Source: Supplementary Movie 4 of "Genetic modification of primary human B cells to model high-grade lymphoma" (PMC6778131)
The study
The authors set up a co-culture system for primary human germinal center (GC) B cells, purified from pediatric tonsils, so that the cells can be grown and genetically altered outside the body. The feeder cells, YK6, are adherent follicular dendritic cell-like cells from human tonsil, immortalized with TERT, P53dd and CDK4, and irradiated before use in the culture protocol.

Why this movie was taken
It is one of five movies comparing culture conditions: GC B cells alone, YK6 alone, and GC B cells on YK6, on YK6-CD40lg or on YK6-CD40lg-IL21. Here GC B cells are on YK6-CD40lg, feeders that carry human CD40 ligand on their membrane but are not engineered to secrete IL21. Single greyscale panel, apparently transmitted light, with no fluorescent marker; the two cell types are not labelled. It runs from plating to 132 h after; 241 frames, so about 33 min apart if evenly spaced. No clock is printed. Scale bar 50 µm.

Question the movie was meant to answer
How do the number, appearance and arrangement of the cells change, if at all, over 132 h on feeders presenting CD40 ligand alone?

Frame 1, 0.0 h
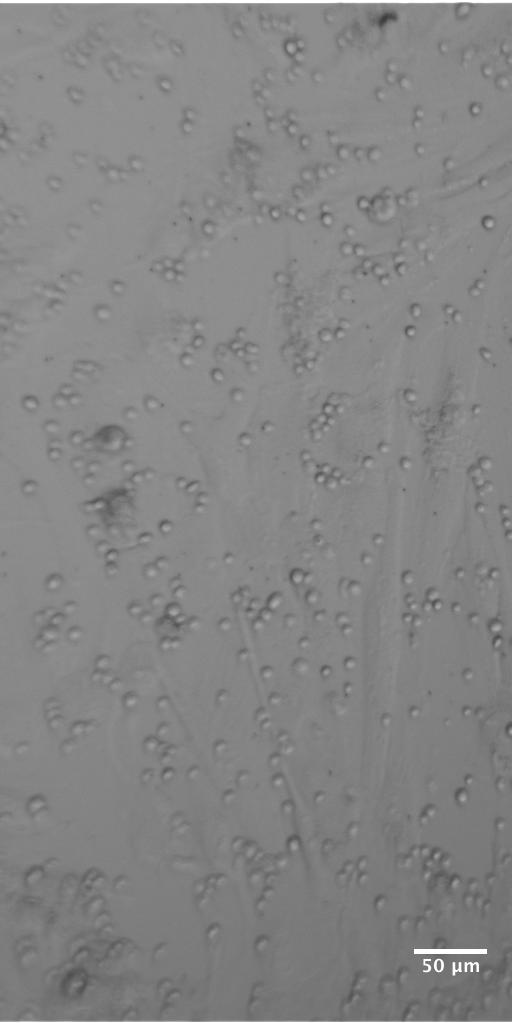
Germinal center B cells are built to divide quickly but die by default: in the tonsil they survive only while T follicular helper cells supply CD40 ligand and IL21, and follicular dendritic cells hold them in place and present antigen. CD40 engagement is known to activate NF-κB and raise pro-survival proteins such as BCL-XL, while IL21 acts through JAK-STAT3 to support proliferation and the germinal center state. Here YK6-CD40lg feeders provide the stromal surface and membrane-bound CD40 ligand, which a B cell can receive only by touching them. The movie therefore asks how far contact-delivered CD40 signalling goes without engineered IL21.

At plating, the presumed B cells are small, smooth and round, mostly about 7–10 µm across, and lie singly or in loose groups of a few cells, so they have settled but not yet organised into clusters. Beneath them the feeders are spread thin, betrayed by faint long edges and granular patches that are probably their organelle-rich centres or debris. A few larger rounded cells could be B-cell blasts or poorly attached feeders; without markers, identity rests on shape. Roundness alone does not prove viability, so motility, growth and division will be the test.

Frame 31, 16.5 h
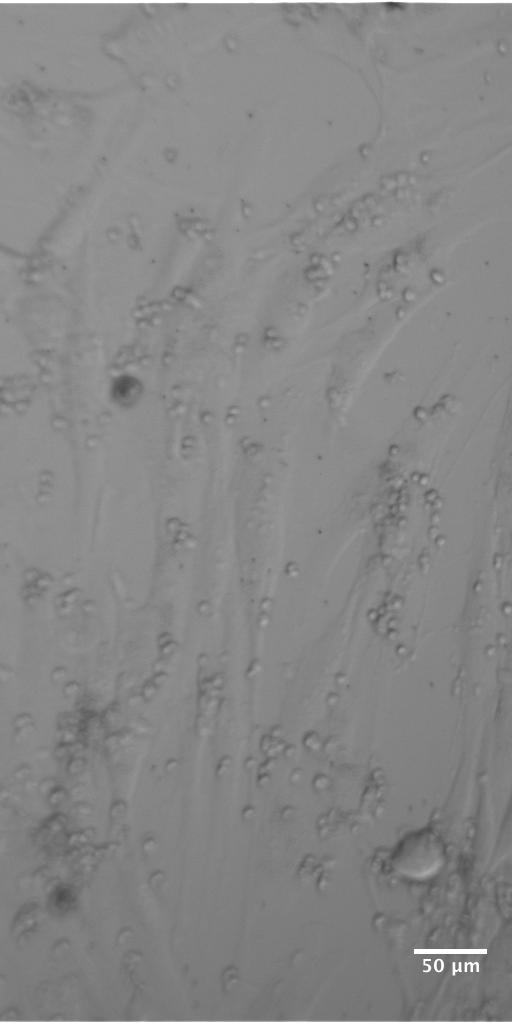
The B cells are sorting onto the feeders, ending up where they can receive membrane-bound CD40 ligand. Scattered singles give way from about 5 to 8 h to short chains and small clumps strung along the long feeder bodies, with open ground cleared between them by 14 to 16.5 h. Lymphocyte crawling with integrin adhesion (LFA-1 to ICAM-1, VLA-4 to VCAM-1) probably drives this, and CD40 signalling is known to strengthen such adhesion. The feeders also shift and align, so they may carry attached cells along.

Fewer separate B cells are visible, and some in the clumps look small and irregular. Early apoptosis is plausible, since germinal center B cells die readily, but crowding, cells leaving the field or slipping beneath feeders would also lower the count. Neither B-cell division nor clear blast growth can be made out, so contact has come before any visible expansion.

The feeders themselves are not static. One becomes a smooth body about 35 µm wide by 15.4 h, at a site where only flat cells lay at 14.8 h, and stays rounded to 16.5 h, as a feeder entering mitosis or losing its grip would. A second is spindle-shaped at 14.8 h, two-lobed at 15.4 h and gone from that spot by 15.9 h; cleavage followed by respreading would explain this, though a brief contraction could look the same.

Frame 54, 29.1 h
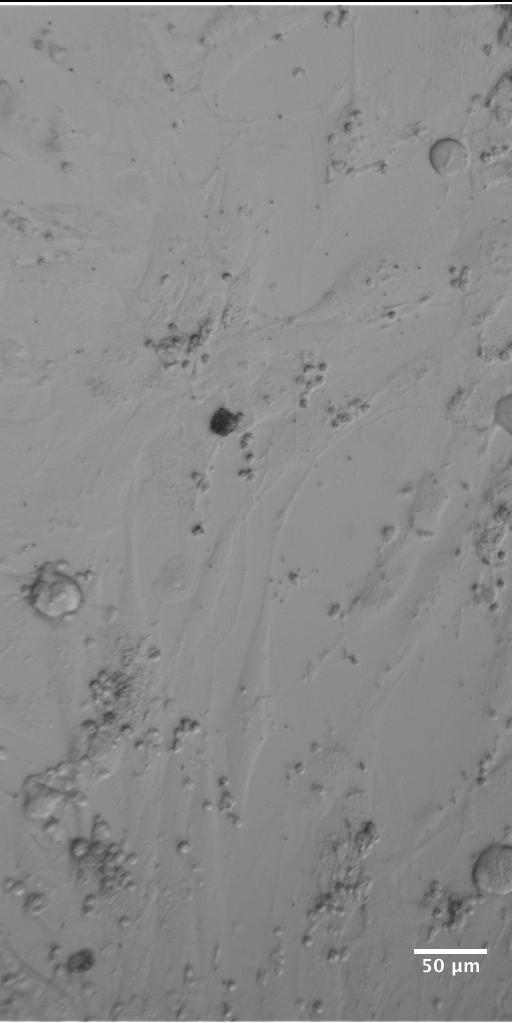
The presumed B cells stay held on the feeders, but contact with CD40 ligand has not visibly expanded them. Chains and loose groups have drawn into fewer, tighter clumps, mainly on granular feeder regions, and isolated cells are scarcer. One large clump travels about 40 to 45 µm toward the field's edge between 16.5 and 26.4 h, far slower than free lymphocyte crawling, so a shifting feeder is probably carrying it; a further jump of about 20 µm at 29.1 h is a field shift, not movement. The feeders' outlines reorganise throughout.

The clumped cells mostly remain small, with no convincing division. Many look compact and irregular at 29.1 h, but a focus change sharpens and darkens them, so this is weak evidence for apoptosis. Cells leaving with the moving clump also confound the falling count. CD40 signalling may be sustaining some cells without driving a detectable proliferative burst.

The large smooth bodies behave as feeders that briefly round up where they sit. Beside the dark granular body, one is round at 20.9 and 21.5 h, contorted into lobes at 22.0 h and flat again by 22.6 h. Another, angular with thin beaded tethers, is drawn up from 27.5 to 28.6 h. Mitotic rounding or stress-induced contraction fits this hour-scale cycle better than drifting debris.

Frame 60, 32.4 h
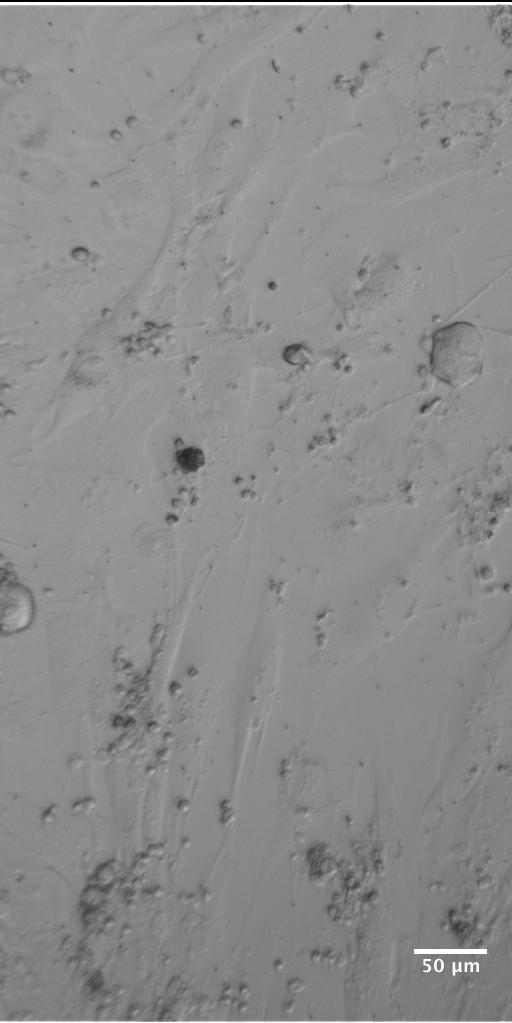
The clumped B cells are holding position rather than exploring or multiplying. Most groups remain recognisable over 3.3 h, and the few cells trailing the dark granular body shift only tens of micrometres. Freely crawling germinal center B cells can cover that distance in minutes, so these cells are either firmly held by adhesion or no longer motile. One group of about six splits into two trios by 30.2 h, through rearrangement rather than division. One trio is lost from view by 32.4 h, after a vacuolated body lay over its position, so displacement, concealment or uptake are all possible. Division is still not evident.

The feeders go on rounding up. One large body persists, with small cells on its rim, as it slides out of view. Near the opposite edge, a feeder still spread at 31.4 h is a ball about 35 µm wide by 31.9 h, anchored by long thin strands like retraction fibres, and is unchanged at 32.4 h. Rapid retraction that leaves such fibres is how adherent cells typically enter mitosis, so division is a good candidate; stress-induced contraction before detachment would look alike at this stage.

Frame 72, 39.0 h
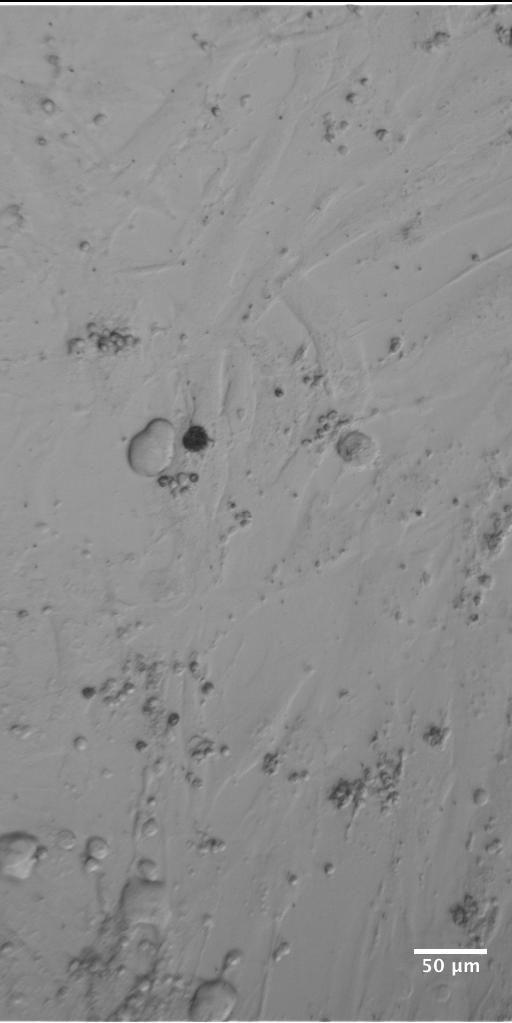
The feeder layer is now the active partner, and its contractions seem to be rearranging the B cells. Near one edge, the tethered body about 35 µm wide becomes a dumbbell of two nearly equal lobes at 33.5 h, and by 34.1 h only flattened, elongated cell outlines remain there. Rounding for about an hour and a half, cleavage and immediate respreading fit a feeder completing division better than swelling or detachment. P53dd and CDK4 weaken cell-cycle checkpoints, so even irradiated feeders might divide, although chromosomes cannot be seen. Next to the dark granular body, a tethered, angular form at 37.9 h becomes rounded with a shallow notch at 39.0 h; whether it will cleave is open.

The small B cells look like passengers. One clump stretches along a rounded feeder at 36.9 h, then lies flatter and about 25 µm away by 39.0 h; the row below the dark body bunches beside the notched feeder.

Near the field's lower edge, however, two or three smooth, round cells of about 14–15 µm, nearly twice the width of their neighbours, stand out from 33 to 37.4 h and shift position along the feeder granules. They are the first candidates for B-cell blasts, and although they could instead be feeder fragments, their smooth outline and movement favour living cells. No B-cell division is seen.

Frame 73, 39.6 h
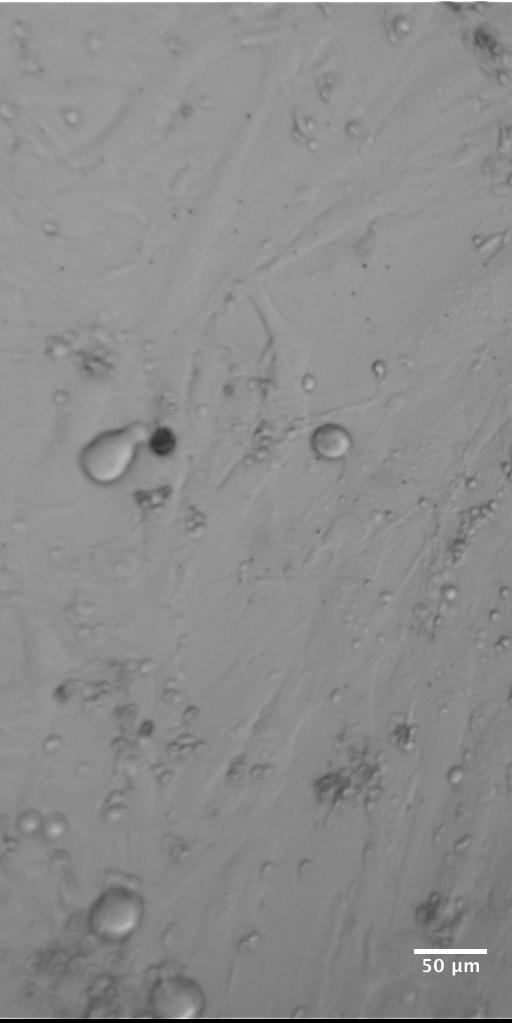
The two-lobed body beside the dark granular one has not separated into daughters. Within about half an hour it has become a pear with a narrow neck reaching the dark body, while its swollen part has moved roughly 10 µm farther away. That argues against cleavage here: a tethered, ballooning cell or giant bleb now fits better, with fluid pushing out membrane detached from a failing cortex. A stretched, poorly attached feeder is also possible, and whether the neck joins the dark body or merely overlaps it is unclear. A second large body persists as a rounded form without furrowing, so it too gives no evidence of completed division.

The B-cell row below the dark body sits tighter and slightly farther from it, probably carried by local adhesion or feeder movement. Other groups largely keep their arrangement; the shared sideways jump of about 20 µm is a field shift, not migration. With focus also changed, neither fewer visible cells nor blurred clumps can be read as B-cell death. Near the lower edge, two smooth, round cells of about 14 µm sit side by side, in keeping with the candidate blasts seen there before; no division is evident.

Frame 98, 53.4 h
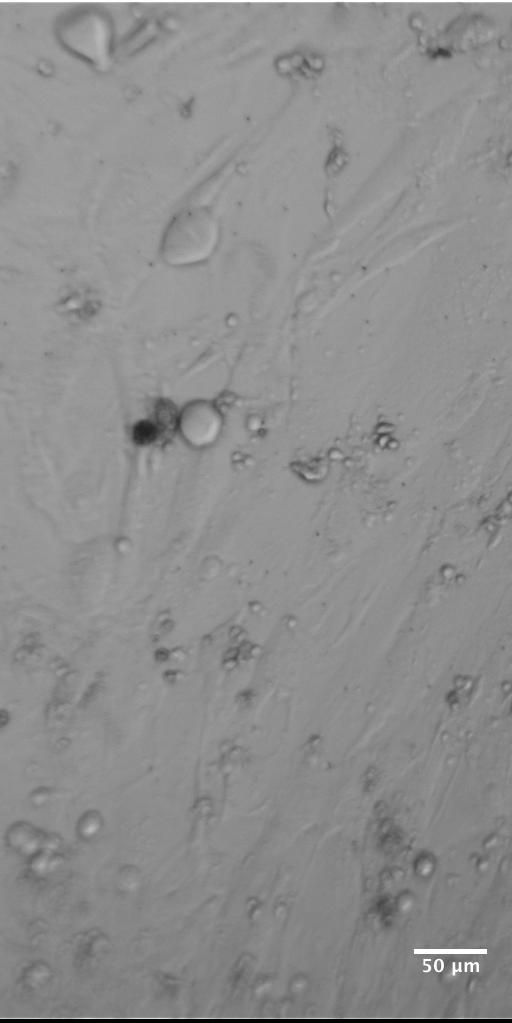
The feeder layer keeps cycling through rounding and respreading, not always with a clean division. The pear beside the dark body is round by 40.1 h, carries one bleb through 44.5 h, contorts into bright lobes at 45.1 h and is flat by 46.2 h. Rounding for seven hours followed by agitated exit without two daughters resembles mitotic slippage, which in human fibroblasts follows prolonged arrest and comes with vigorous cell movement (PMC4562906). Farther down the layer, a cell that rounds at 41.2 h is replaced at 44.5 h by two angular bodies in contact, which bleb at 45.6 h and are lost as distinct forms by 46.7 h: attempted division is likely, its success unproven. At 47.3 h another feeder rounds up against the dark body and is still round at 53.4 h, when a teardrop-shaped cell elsewhere trails a long tail.

Near the field's lower edge, the candidate B-cell blasts become convincing. Singles and pairs present around 40 to 45 h gather into a loose group of about five by 46.2 h, many 14–15 µm wide. They change partners repeatedly and by 53.4 h form a compact group of about half a dozen with one large cell nearby. Gathering explains the group, and no division is resolved. The older clumps elsewhere remain small-celled and hardly move.

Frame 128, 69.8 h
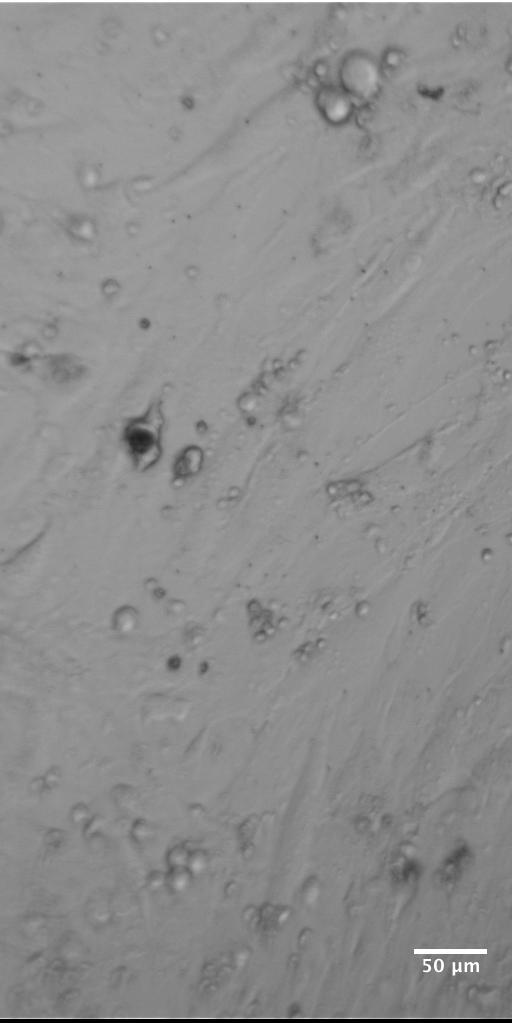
The blasts near the field's lower edge show that they are alive and motile. Between about 60 and 63 h, a compact group of roughly seven or eight crawls some 75 µm as a unit, stretching and rounding, while small dark spheres nearby stay put. It then loosens and regroups, and about five lie together at 69.8 h, some near 15 µm across. Several smooth, dark, shrunken spheres barely move for over 10 h, better evidence of pyknotic, probably apoptotic B cells than before. Death and activation therefore probably coexist under CD40 ligand, though no division is resolved.

Beside the dark body, the large round feeder is gone by 54.5 h, leaving a granular, oval, vacuolated cell that draws away from the dark body by about 57 h and then persists: a feeder that rounded and deteriorated is the likely source. The dark body stays compact within faint feeder outlines until a ragged cell appears around it at 66.6 h, angular and pointed by 67.1 h. A feeder contracting around engulfed debris is plausible, though overlap would look alike.

Elsewhere the teardrop cell flattens by 53.9 h. A smaller round cell appears at its tip by 56.1 h, holds for over four hours and flattens abruptly at 61.1 h, with no daughters seen.

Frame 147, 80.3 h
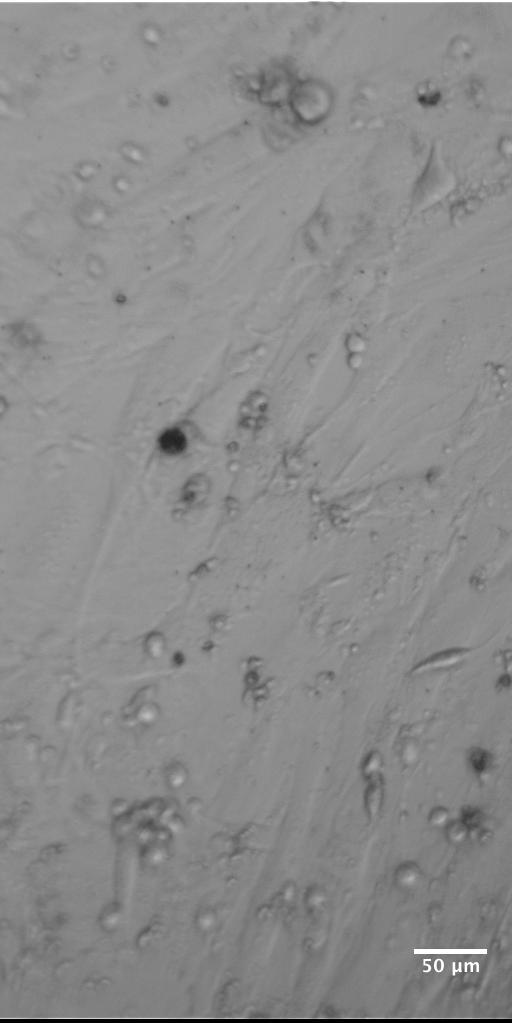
The activated-looking B cells are assembling into a larger aggregate, the clearest sign yet that contact with CD40 ligand may be sustaining part of the population. Near the lower edge, the group of about five merges with neighbours by 73.2 h, and at 80.3 h roughly ten smooth cells, many about 12–14 µm across, remain packed together. Homotypic adhesion, which CD40 signalling is known to promote through LFA-1 and ICAM-1, probably contributes. Recruitment is evident; division may add cells but is not resolved. Elsewhere, small dark spheres persist, consistent with dead cells coexisting with these survivors.

The angular feeder flattens between 73.2 and 77.0 h, leaving the compact dark body with faint processes around it. This favours a feeder respreading around retained, perhaps engulfed, material. Its vacuolated neighbour also loses its sharp rim, through flattening or deterioration. Two slender, spindle-shaped cells emerge by 73.2 h and persist, so feeders can narrow for hours without rounding; migration or partial retraction could explain this.

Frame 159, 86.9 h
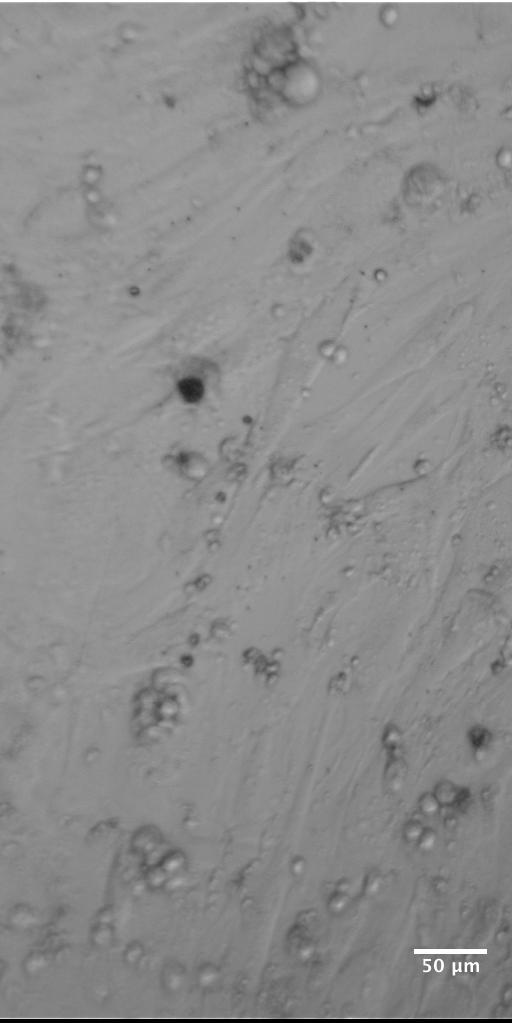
The surviving B cells are dividing. Above and to one side of the dark body, a smooth cell about 14 µm across stays single from 82.5 to 85.2 h and is replaced at 85.8 h by two equal, touching cells of about 10–11 µm. The smaller companion seen beside it at 80 to 81 h had already moved away, so it does not explain the pair. A second case lies beside a dark clump near the opposite lower corner: a single cell about 15 µm wide, followed from 80.3 h, touches a short chain of blasts by 82.0 h and at 83.0 h gives way to two cells of about 11 µm, while the rest of the chain keeps its number. Two daughters sharing a parent's volume fit mitosis, so CD40 ligand, perhaps with signals retained from the tonsil, permits cycling in at least some cells.

The large aggregate proves dynamic: it stretches toward a smaller neighbouring group at 81.4 h and separates by 82.5 h, leaving the neighbour with roughly ten cells and itself with fewer. Motile cells changing partners explain this without net expansion.

Feeder fates diverge. The triangular cell rounds within about an hour, then swells and turns granular without dividing, suggesting failed mitosis or death. An elongated cell condenses into dark lobes, resembling apoptosis, while one spindle flattens, probably respreading.

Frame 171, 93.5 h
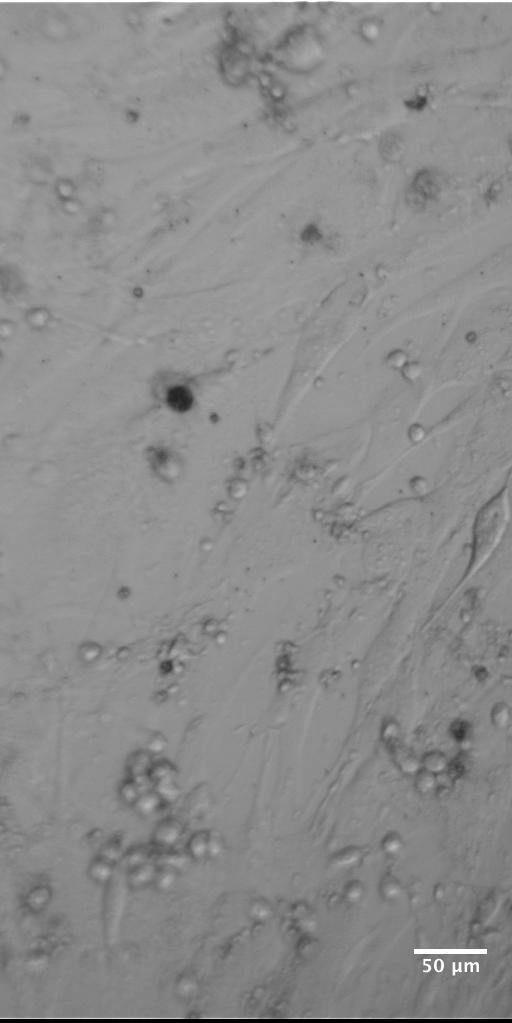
The activated-looking B cells are behaving as motile, mutually adhesive cells, so my "passengers" reading no longer fits them. The upper aggregate stretches alongside a small dark sphere by 88.0 to 90.2 h, then tightens and withdraws, moving roughly 75 µm by 93.5 h to touch the lower aggregate. The sphere barely moves, so a feeder carrying everything along is unlikely; cell crawling coupled by LFA-1/ICAM-1 adhesion is more probable. Nearby, larger single cells gather and one elongates, as a crawling lymphocyte would, while dark spheres stay inert, consistent with dead cells.

The presumed daughters part by 90.2 h, drift together and touch again by 93.5 h, so both appear viable. A similar third cell appears below them at 91.3 h; arrival is as likely as division. Contact between aggregates likewise shows recruitment, not proven expansion.

Some feeders remain well spread: one spindle broadens, and another sharply outlined one appears by 89.1 h and persists, preserving surface on which CD40 ligand could be presented.

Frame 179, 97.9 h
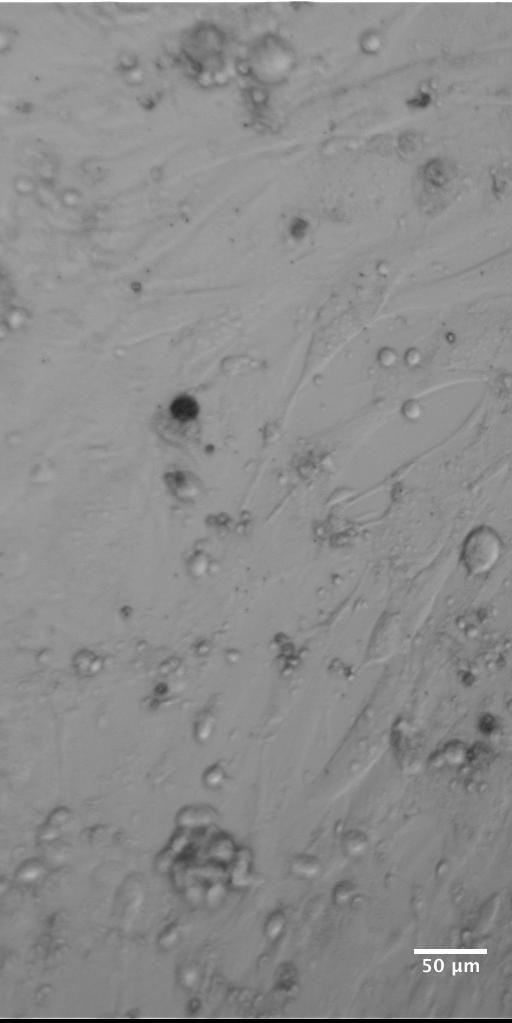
The activated-looking B cells have completed a fusion, which supports the motile, adhesive reading. The two touching aggregates join by 94.0 h, form an elongated mass by 95.2 h, and compact into one roughly rounded cluster about 65–70 µm across by 97.9 h. Crawling cells exchanging neighbours while maximising mutual contact would round a cluster in this way, probably through LFA-1/ICAM-1 adhesion. Overlapping, differently focused cells suggest stacking, so some may lose direct contact with feeder-bound CD40 ligand. At least twenty cells seem present, but merger explains the larger cluster without requiring proliferation. Elongated or teardrop-shaped single cells nearby suggest that crawling continues outside it.

The presumed daughters alternate between contact and a small gap, stay similar in size and do not visibly divide again.

The sharply outlined spindle-shaped feeder does not remain spread: it thickens by 95.2 h, becomes teardrop-shaped by 96.2 h and is nearly round, about 30 µm across, by 97.9 h. Mitotic entry or stress-induced retraction could explain this; no cleavage is visible.

